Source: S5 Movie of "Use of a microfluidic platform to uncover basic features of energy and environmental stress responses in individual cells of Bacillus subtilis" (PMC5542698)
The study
The authors grow B. subtilis in a microfluidic device under constant medium flow, add a defined stressor, and follow single-cell lineages for many generations to examine activation of the general stress-response sigma factor σB by energy and environmental stress.

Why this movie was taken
It belongs to the energy-stress experiments with CCCP, an inhibitor of oxidative phosphorylation that depletes ATP. The cells (strain MTC1906, immotile, also lacking the blue-light sensor gene ytvA) are deleted for rsbP, which encodes a phosphatase of the energy-stress branch. The greyscale images are the GFP channel, showing PrsbV-mNeonGreen, a reporter of σB activity (brighter means more reporter). Several side channels stand side by side, with mother cells toward the bottom and the feeding/waste channel at the top. Images are 10 min apart; the clock (hours:minutes) runs from 00:00 to 26:30. The label "55 uM CCCP" appears when CCCP is introduced. No scale is given.

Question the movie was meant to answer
Does the σB reporter signal in cells lacking rsbP change after 55 µM CCCP is added, and if so, when and how?

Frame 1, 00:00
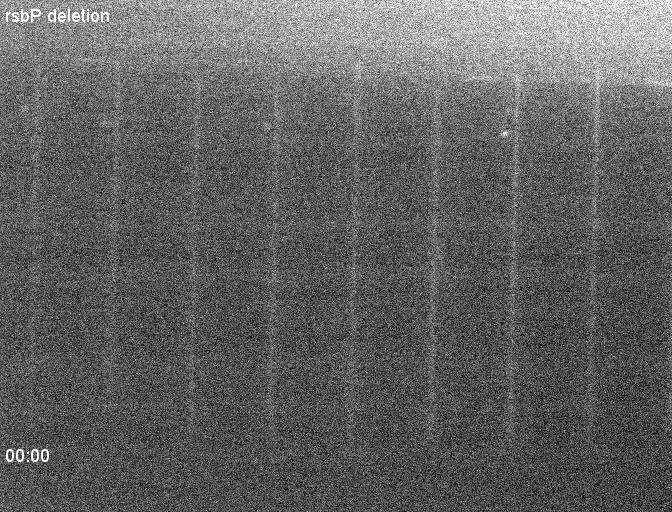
These lineages of immotile *B. subtilis* are confined to narrow side channels, where mother cells remain at the closed ends and growth pushes descendants toward the feeding channel, which supplies medium and carries away waste. In unstressed cells, other work shows that the anti-sigma factor RsbW holds σB inactive and also uses ATP to phosphorylate its antagonist, RsbV. Stress frees σB when a phosphatase restores RsbV to its unphosphorylated form, which captures RsbW. RsbP, working with RsbQ, does this in energy stress; RsbU, released through the stressosome and RsbT, does it in environmental stress. Released σB then drives its own operon from PrsbV, so mNeonGreen reports that activity.

CCCP will collapse the proton gradient and lower ATP. Without RsbP, any response would have to come another way, perhaps through residual RsbU activity or weaker phosphorylation of RsbV by RsbW as ATP falls.

For now σB is at most at basal activity: the cell files barely rise above background, with similar dimness from mother cells to the open ends, and no cell stands out as pulsing. This faint signal could be leaky PrsbV expression, autofluorescence or both. Individual cells and divisions cannot be resolved, so growth cannot be judged yet.

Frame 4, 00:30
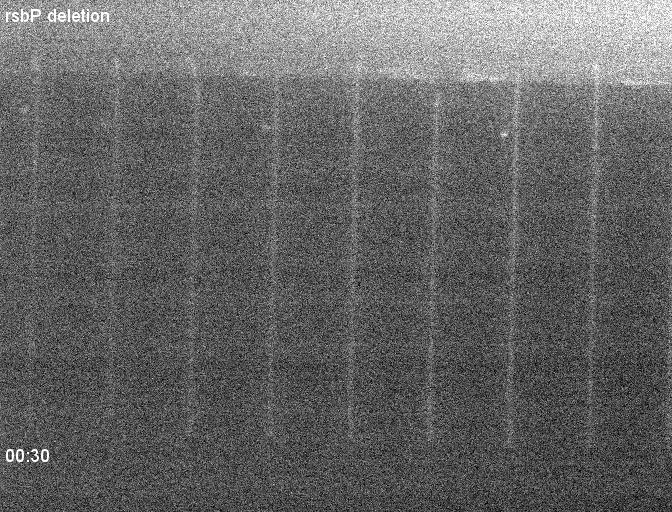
ΣB stays at its basal level in these lineages, with no CCCP label yet. PrsbV-mNeonGreen remains barely above background from the mother cells to the open ends, and the small differences along each file are no larger than the frame-to-frame noise. This extends the unstressed baseline: RsbW is presumably still phosphorylating RsbV and holding σB, and no cell shows a clear spontaneous pulse.

The files do turn over at their open ends. One reaches into the feeding channel at 00:10 but stops short of its mouth by 00:30, while faint rod-like bodies along the channel edge, probably expelled cells or short chains, change position between frames. Growth probably pushes descendants out until the medium flow shears them away, which refines the earlier view that growth could not be judged at all. Flow alone could also dislodge the end cells, and no division is resolved, so no growth rate can be read.

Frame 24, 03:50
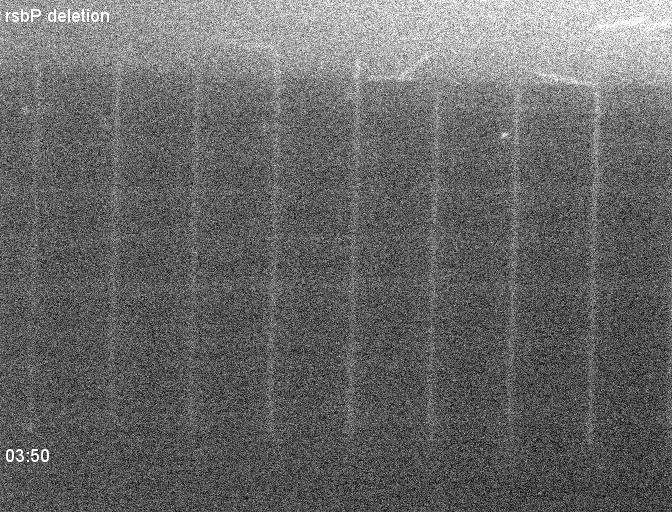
ΣB remains at its basal level through more than three hours of unstressed growth, with no CCCP label yet. PrsbV-mNeonGreen is still barely above background along every file, and no mother cell or descendant shows a pulse that outlasts the noise. RsbW presumably still has enough ATP to keep RsbV phosphorylated and σB captive.

The lineages are evidently growing. Chains of descendants emerge from several side channels and bend the same way into the feeding channel, first from one file around 01:40 to 02:40, then from its neighbour by 03:20, with more along the edge at 03:50. The files stay filled despite repeatedly losing cells, which weakens the earlier idea that flow alone strips their ends: growth must be replacing them. The cells probably remain joined after division until flow breaks the chain, though septa cannot be resolved. This gives a steady, growing baseline against which to judge CCCP.

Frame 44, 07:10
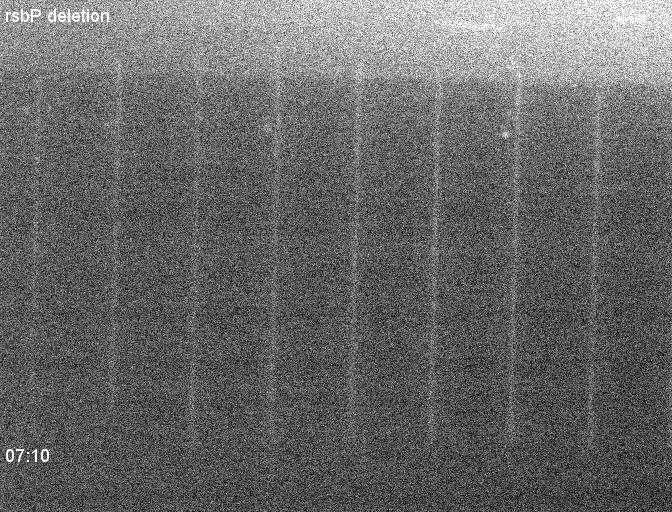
ΣB stays at its basal level through seven hours of unstressed growth, and CCCP has still not been introduced. PrsbV-mNeonGreen only creeps up by about 15% in all files together since the start, too slow and uniform for a pulse and probably optical drift. The one bright spot beside a file stays fixed while the lineages turn over, so it is not a pulsing cell. Differences between files persist without diverging, and probably reflect uneven illumination or focus more than σB activity.

The lineages still seem to be shedding descendants: file ends advance and retreat at the mouths, and chains lie in the feeding channel at 04:20 and 05:00. Within the files, the faint texture drifts outward as if cells were doubling about every 20 to 25 minutes, although this estimate is weak at such low signal. From 05:30 the bodies in the feeding channel are mostly shorter and farther from the mouths, perhaps because chains break sooner, though intermittent sampling of flowing cells could give the same impression. In unstressed cells, other work finds RsbP more active than RsbU and responsible for the basal level of σB activity (PMC3183031), so its loss should lower that level and not raise it, consistent with the absence of any visible activation here.

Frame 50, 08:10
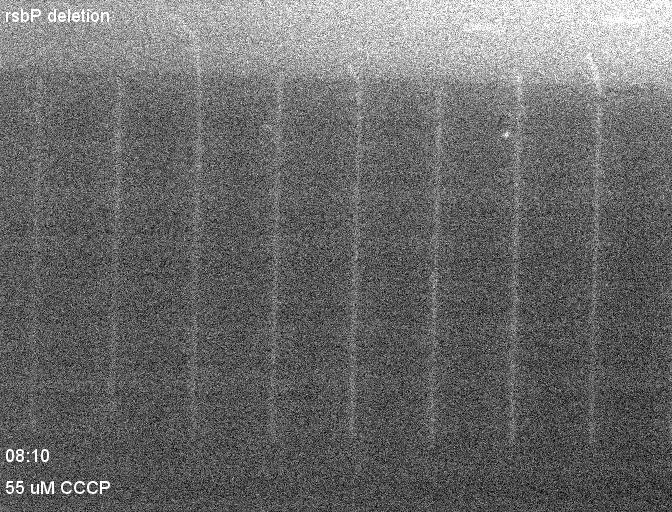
CCCP is introduced at 07:20, and no σB pulse follows in these ΔrsbP cells over the next 50 minutes, but the files do not return fully to their earlier dimness. PrsbV-mNeonGreen jumps by about a third at 07:40, mostly for that frame alone, which looks like imaging flicker; from 07:50 to 08:10 all files nevertheless stay about 15% above their level just before the label. No mother cell or descendant stands out within this small shared shift. It could be optical drift, or the start of a weak σB response as falling ATP slows the phosphorylation of RsbV by RsbW. In either case, most σB must still be captive, perhaps because glycolysis supplies ATP or because CCCP has not fully arrived. Reporter synthesis and maturation also take time, so a later response remains possible.

The lineages are probably still growing: chains emerge from one file around 07:50–08:00, its neighbour by 08:00–08:10, and another by 08:10, all bending the same way. Their return weakens my suggestion that chains were breaking sooner, although reduced shear during the medium switch could also preserve them. Slower growth cannot be excluded.

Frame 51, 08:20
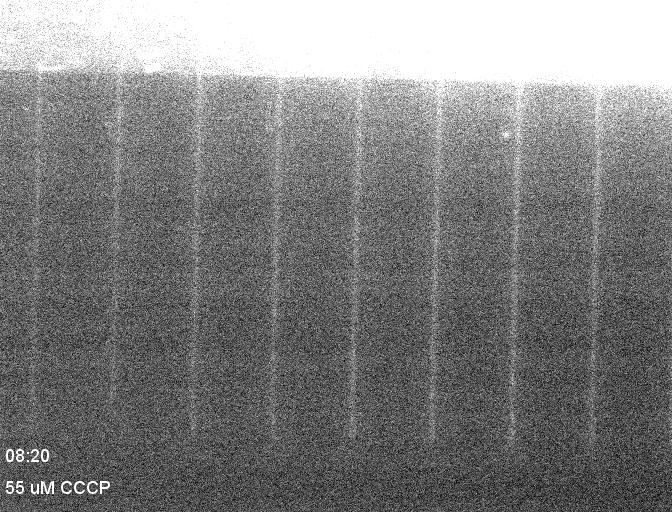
The lineages still show no clear σB response, but the medium around their open ends appears to have changed. The feeding channel turns intensely bright within one 10-minute interval, far too fast and too extensive for PrsbV-driven mNeonGreen to be made and matured. Fluorescent medium arriving with the CCCP is a likely source; a mass of cells or debris upstream is possible. If it is the medium, effective exposure may begin only about now, so the preceding 50 minutes may not have tested the response, contrary to my earlier reading that CCCP had probably already begun to act.

The files brighten with it by about a quarter along their whole length, including the mother-cell ends, while the cell-free material near the mouths brightens too. A uniform step within one interval is more like extra light from the channel than new reporter, though it hides any small PrsbV-mNeonGreen rise beneath it. No single cell stands out, so RsbW presumably still holds most σB. The glare also hides most emerging chains, so their apparent loss says nothing about growth.

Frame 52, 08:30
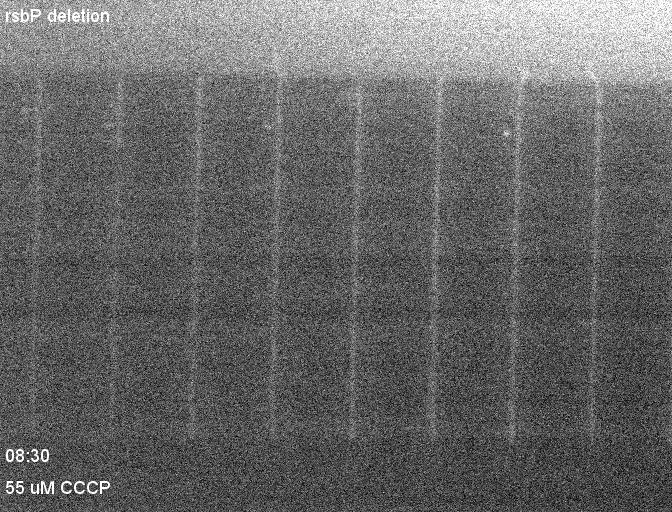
The lineages show no strong σB activation 70 minutes after the CCCP label appeared. As the feeding channel dims sharply, most of the extra brightness in the files goes with that of the cell-free material, so it was mainly glare and not PrsbV-mNeonGreen made by cells. The files settle about a fifth brighter than just before the label, evenly from mother cells to open ends. That leaves room for a weak shared rise in σB activity, or for drift in illumination. RsbW presumably still captures most σB, although cells that met CCCP only recently might not yet have made and matured much reporter.

The brief signal in the feeding channel weakens my suggestion that the CCCP medium itself fluoresces strongly, since a steady supply should have kept the channel bright. A passing plug of fluorescent material is more likely, perhaps tracer or debris carried at the medium switch. It therefore cannot fix when CCCP arrived. Short file ends are visible again at a few mouths, but one interval cannot show whether growth has slowed.

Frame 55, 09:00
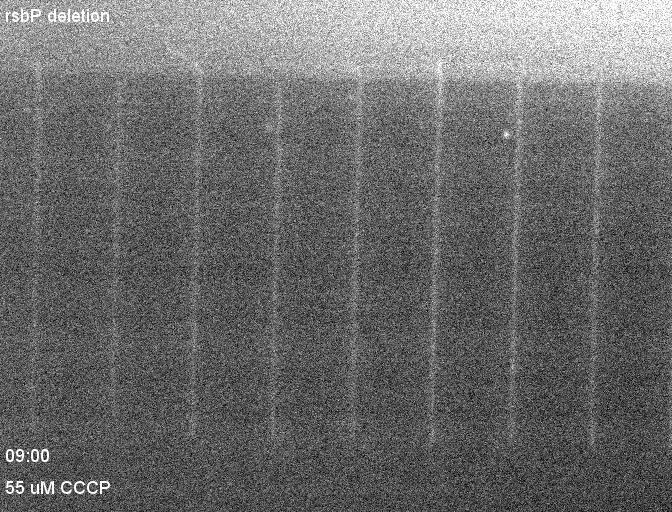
These lineages keep growing 100 minutes after the CCCP label appeared, while σB shows at most a weak, shared rise. A chain of descendants reaches well into the feeding channel from one file at 08:40, bends sharply there at 08:50, and has only a short end with a faint trace beyond it by 09:00. Another file extends past its mouth at 08:40, ends inside it at 08:50, then emerges again by 09:00. Since the label, the faint texture in the files has moved outward at a rate that fits a doubling time of roughly 20 to 25 minutes, which argues against growth arrest.

PrsbV-mNeonGreen is now about 30% brighter in every file than just before the label, down to the mother cells, with no distinct pulse. The feeding channel is also slightly brighter, so part of this may be optical; the rest could be a little σB escaping RsbW. The slightly brighter file end at 09:00 lies against the bright channel. Continued growth suggests that ATP has not fallen severely, perhaps because glycolysis compensates or CCCP exposure is incomplete. RsbW could then keep phosphorylating RsbV, with no RsbP to reverse it. A later response remains possible.

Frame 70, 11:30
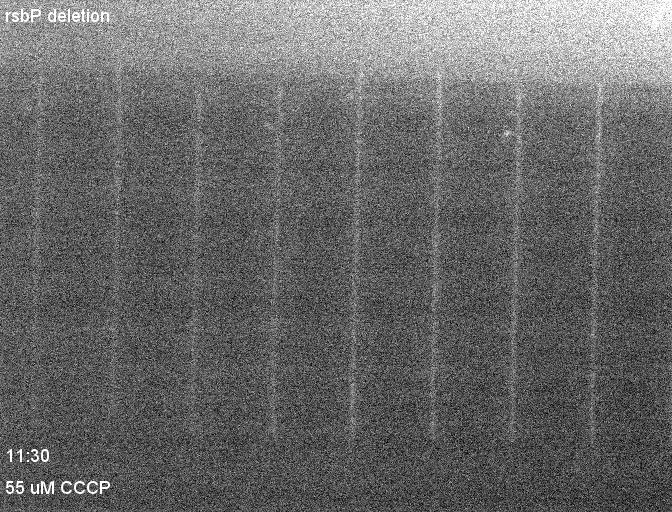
ΣB remains largely captive in these ΔrsbP lineages more than four hours after the CCCP label appeared. The small shared excess of PrsbV-mNeonGreen lasts until about 09:10, falls by 09:40, and then holds roughly 15% above the level before the label; no cell or file departs from the others. So small a change could be a weak, brief σB response or drift in illumination. mNeonGreen matures within tens of minutes in other work, so a reporter delay no longer explains the lack of strong activation. In other work, energy stress activates σB through RsbP, and falling ATP also weakens RsbW's kinase activity (PMC3183031). Here RsbW probably keeps most RsbV phosphorylated, and neither RsbU nor any fall in ATP shifts that balance far.

The lineages keep expelling descendants: chains bend into the feeding channel from separate files at 09:50, 10:20 and 10:40, and one such file has drawn back inside its mouth by 11:00. Outward movement within the files fits a doubling time of about 23 minutes, so there is no sign of slowing. Either ATP is sustained well enough for growth, or CCCP exposure is weak; the frames here cannot tell which.

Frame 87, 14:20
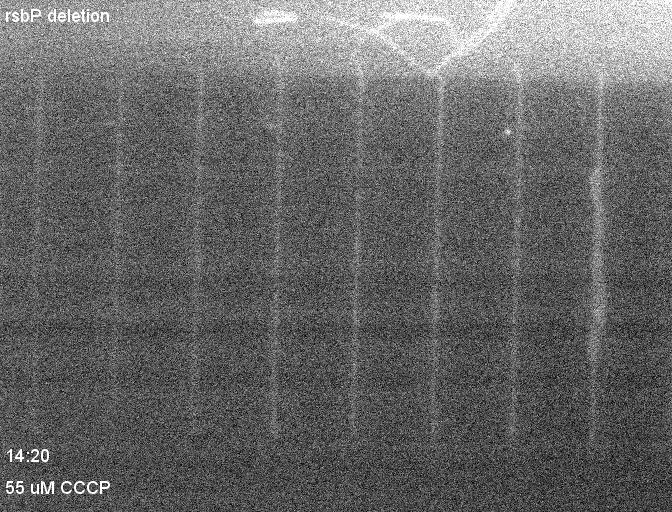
ΣB stays at its basal level across most of these ΔrsbP lineages, now seven hours after the CCCP label, but one file changes shape. Its middle half widens and carries more signal by 14:20, after only a slight local thickening at 13:50, while the stretch toward the mother cell stays narrow and dim. Cells there have probably swollen, or a growing chain has buckled so that cells lie side by side. Either would put more basal fluorescence into the channel, so the brightening alone does not show PrsbV activation. A local σB pulse remains possible, and would have to outlast the change in shape.

The lineages still expel descendants: file ends reach out around 13:00–13:20, and bent chains emerge from two neighbouring files at 13:50. By 14:20 much longer strands are tangled at another mouth, perhaps chains carried from upstream and snagged there. They look brighter than the files, but overlap and channel glare prevent reading this as σB activity. Growth under CCCP therefore appears to continue.

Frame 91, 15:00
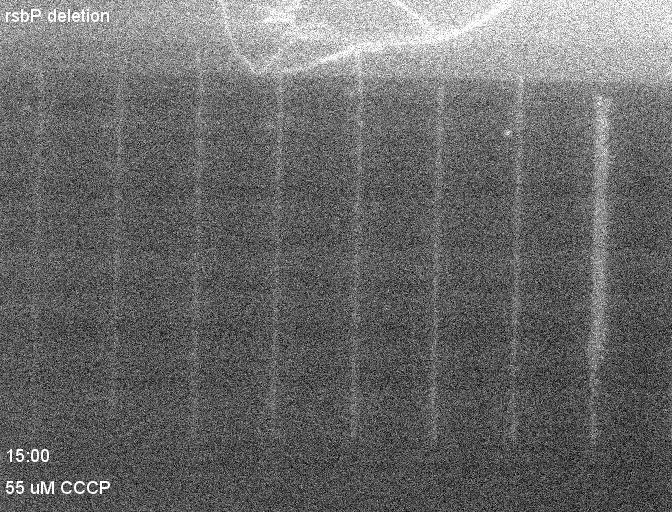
ΣB stays at its basal level in seven of the eight files, while the thickened file now fills with cells nearly to its mouth. The thickening starts at the same place throughout, short of the mother cell, but its outer limit shifts outward by 14:30, lies behind a narrow tip at 14:40, then reaches the retracted file end by 15:00. A doubled chain growing toward the exit would produce this, with two rows of dim cells stacking their signal. That now looks likelier than a σB pulse, because PrsbV-mNeonGreen does not rise in the narrow stretch or in neighbouring files exposed to the same CCCP. Swollen cells, or a modest local rise in reporter per cell, cannot be ruled out.

The tangled strand's contact point moves steadily along the mouths, past two neighbouring files by 15:00, so it was snagged rather than rooted in one file. It is probably growing, or being dragged by flow. Its brightness remains unreliable evidence of σB activity.

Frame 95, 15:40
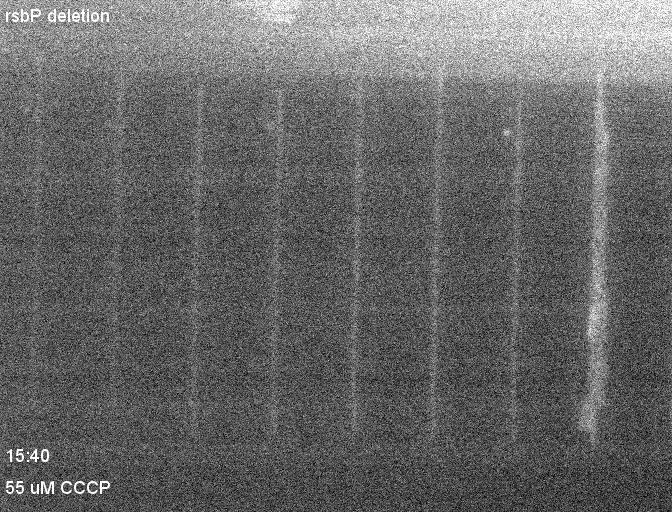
ΣB shows no activation in seven of the eight lineages more than eight hours after the CCCP label, but the thickening in the remaining file now spreads inward. Its inner limit hardly moves by 15:10, advances quickly toward the mother cell by 15:30 and then slows near the closed end. This corrects my earlier reading that it always starts short of the mother cell and grows only outward. By 15:40 its blunt inner end lies to one side of a narrow tip, as if a second row of cells had grown or been pushed alongside the original file. Spreading swelling could look similar. The thick stretch also looks brighter, and even its narrow outer tip outshines the neighbouring files, so stacking alone may not explain the signal. A local rise in PrsbV-mNeonGreen is possible, but it is not a shared response to CCCP.

The snagged strand has left the mouths by 15:20, probably swept off by flow. A faint bent chain appears at one mouth at 15:30, and that file has retracted by 15:40, consistent with continued shedding.

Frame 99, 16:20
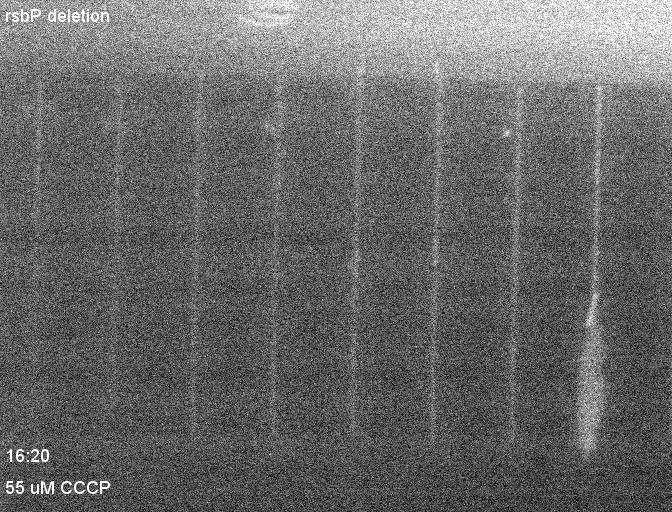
The outer half of the crowded file abruptly loses its extra width, while σB stays at its basal level in the other seven lineages nine hours after the CCCP label. By 15:50 a narrow file remains there, and through 16:20 it is about 1.2 to 1.5 times as bright as its neighbour, where the two had been nearly equal before the crowding. mNeonGreen is stable, and dilution by growth could not remove so much signal in 10 minutes, so extra cells have probably been pushed or pulled out of the mouth, or have lysed. Stacking therefore made most of the lost signal, but the excess left in a single file keeps a modest PrsbV rise possible.

The remaining thick mass creeps toward the closed end and, by 16:20, fills and blunts it. Its outer limit hardly moves until 16:10, then recedes, leaving a brighter, tilted rod at its neck, probably a cell that had lain along its side. That favours side-by-side packing, though the smooth, broad mass could still contain swollen cells.

Bent chains emerge from two other files at 16:10, consistent with continued growth and shedding under CCCP.

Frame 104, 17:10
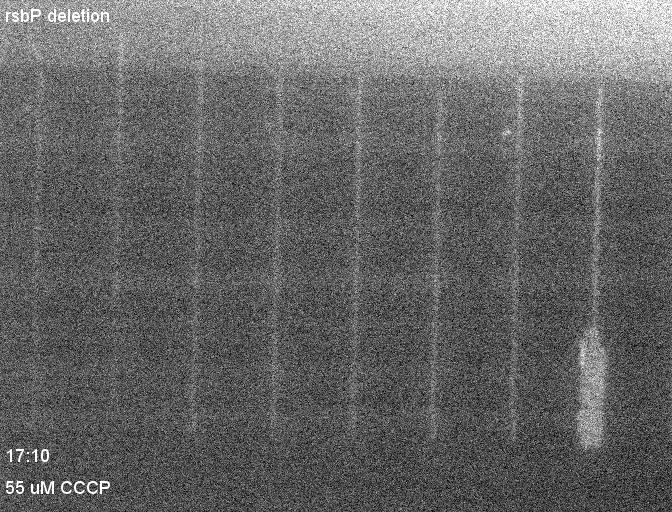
The crowded lineage is packing and releasing cells, while σB stays at its basal level in the other seven files almost ten hours after the CCCP label. The bright rod at its neck is gone by 16:30, when a similar bright segment lies near the mouth; by 16:40 that too has gone. If it is the same cell, growth of the packed cells behind it probably drove it rapidly out.

The mass then extends outward by 16:50, retreats by 17:00 and edges out again by 17:10, as its tapered inner end broadens to fill the closed end. A brighter, rod-like streak along one outer shoulder at 17:00–17:10 favours several cells side by side over one swollen cell. Overlap could explain this streak and the mass's extra signal, but the single file beyond it remains slightly brighter than its neighbours, so a modest PrsbV rise in this lineage remains possible.

Another file sends a bent chain into the feeding channel at 16:40–16:50, and its neighbour extends out by 17:10, consistent with continued growth under CCCP.

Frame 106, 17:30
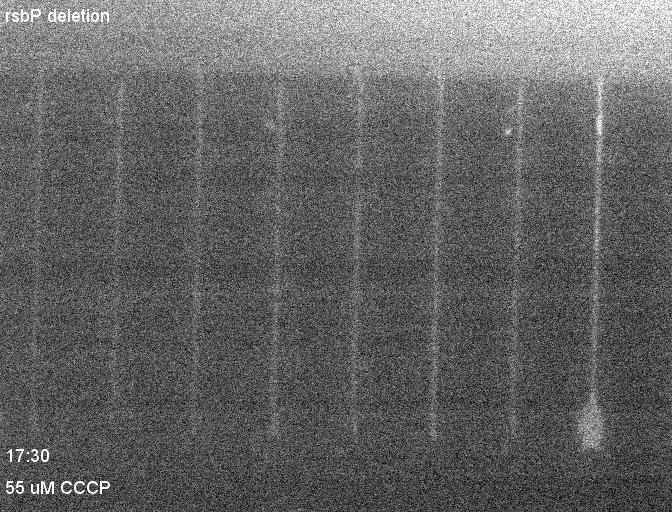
The crowded lineage sheds most of its packed cells in one step, while σB stays at its basal level in the other seven files just over ten hours after the CCCP label. The mass holds its length through 17:20, with the rod-like streak still on its outer shoulder. By 17:30 it has collapsed to a small, dimmer bulb around the closed end, and a single narrow file occupies the space it left. As in the earlier sudden loss, this is too fast for dilution of mNeonGreen by growth. The extra cells probably slid out toward the mouth, where a brighter short segment now lies, perhaps one of them; lysis remains possible.

Before the collapse, the mass was nearly four times as wide as a normal file and gave about six times its signal, so packing explains most of its brightness but perhaps not all. The file that replaces it is of normal width, yet nearly twice as bright as its neighbour. Cells coming from the pile may therefore carry more PrsbV-mNeonGreen, a modest local rise in σB activity, unless cells overlap in depth.

Another file withdraws from the feeding channel by 17:20, consistent with continued shedding.

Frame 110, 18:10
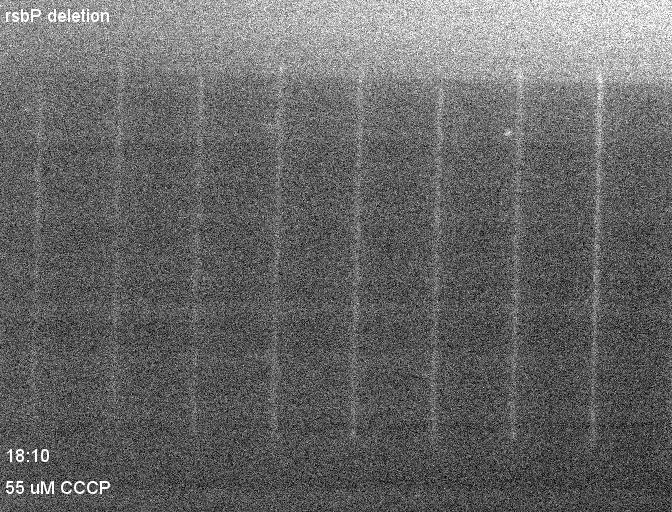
The one crowded lineage returns to a single file almost eleven hours after the CCCP label, while the other seven stay at basal σB. Its remaining mass contracts into a rounded body by 17:40, with a narrow cell tip still reaching the closed end beyond it. The body keeps its brightness at 17:50, but by 18:00 only a slightly thick segment remains, also gone by 18:10. No displaced bulk is seen moving along the file. This smooth, round form and local disappearance make a swollen, perhaps wall-damaged cell that lysed more plausible than my earlier notes allowed, though packed cells could have slipped out between frames.

The lineage survives and loses its extra signal from the mother-cell end outward: the innermost stretch matches its neighbour by 18:10, while the outer part is still about 1.4 times as bright. Growth of newer, dimmer cells behind brighter ones would give this order, so any PrsbV-mNeonGreen rise was confined to cells from the pile.

The bright segment near the mouth leaves by 17:40, and the adjacent file withdraws at 17:50 and refills its mouth by 18:00, consistent with continued growth and shedding.

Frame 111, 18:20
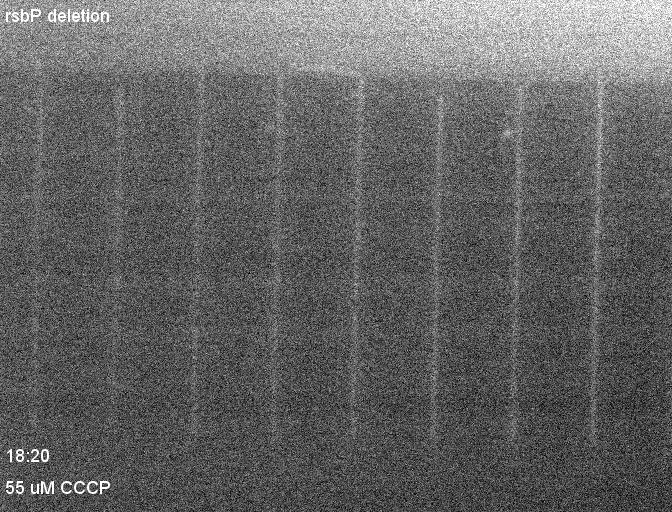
ΣB stays at its basal level in all eight ΔrsbP lineages eleven hours after the CCCP label. PrsbV-mNeonGreen shows no new rise from mother cells to open ends, so RsbW presumably still keeps enough RsbV phosphorylated to hold σB. The lineage that had been crowded remains a single file, with no renewed swelling or packing near its mother cell. The brightest file looks slightly dimmer toward its mouth, but the fixed spot beside its neighbour also blurs, so a small focus shift could explain this without any loss of reporter.

The lineages continue to turn over at their ends. A chain near the fifth mouth now lies along the feeding-channel edge as far as the next mouth. It probably grew out of that file and was bent by flow, though a passing chain could have lodged there. The file on its other side has pulled back inside its mouth, probably after losing end cells. Both fit continued growth and shedding under CCCP, but one interval gives no rate.

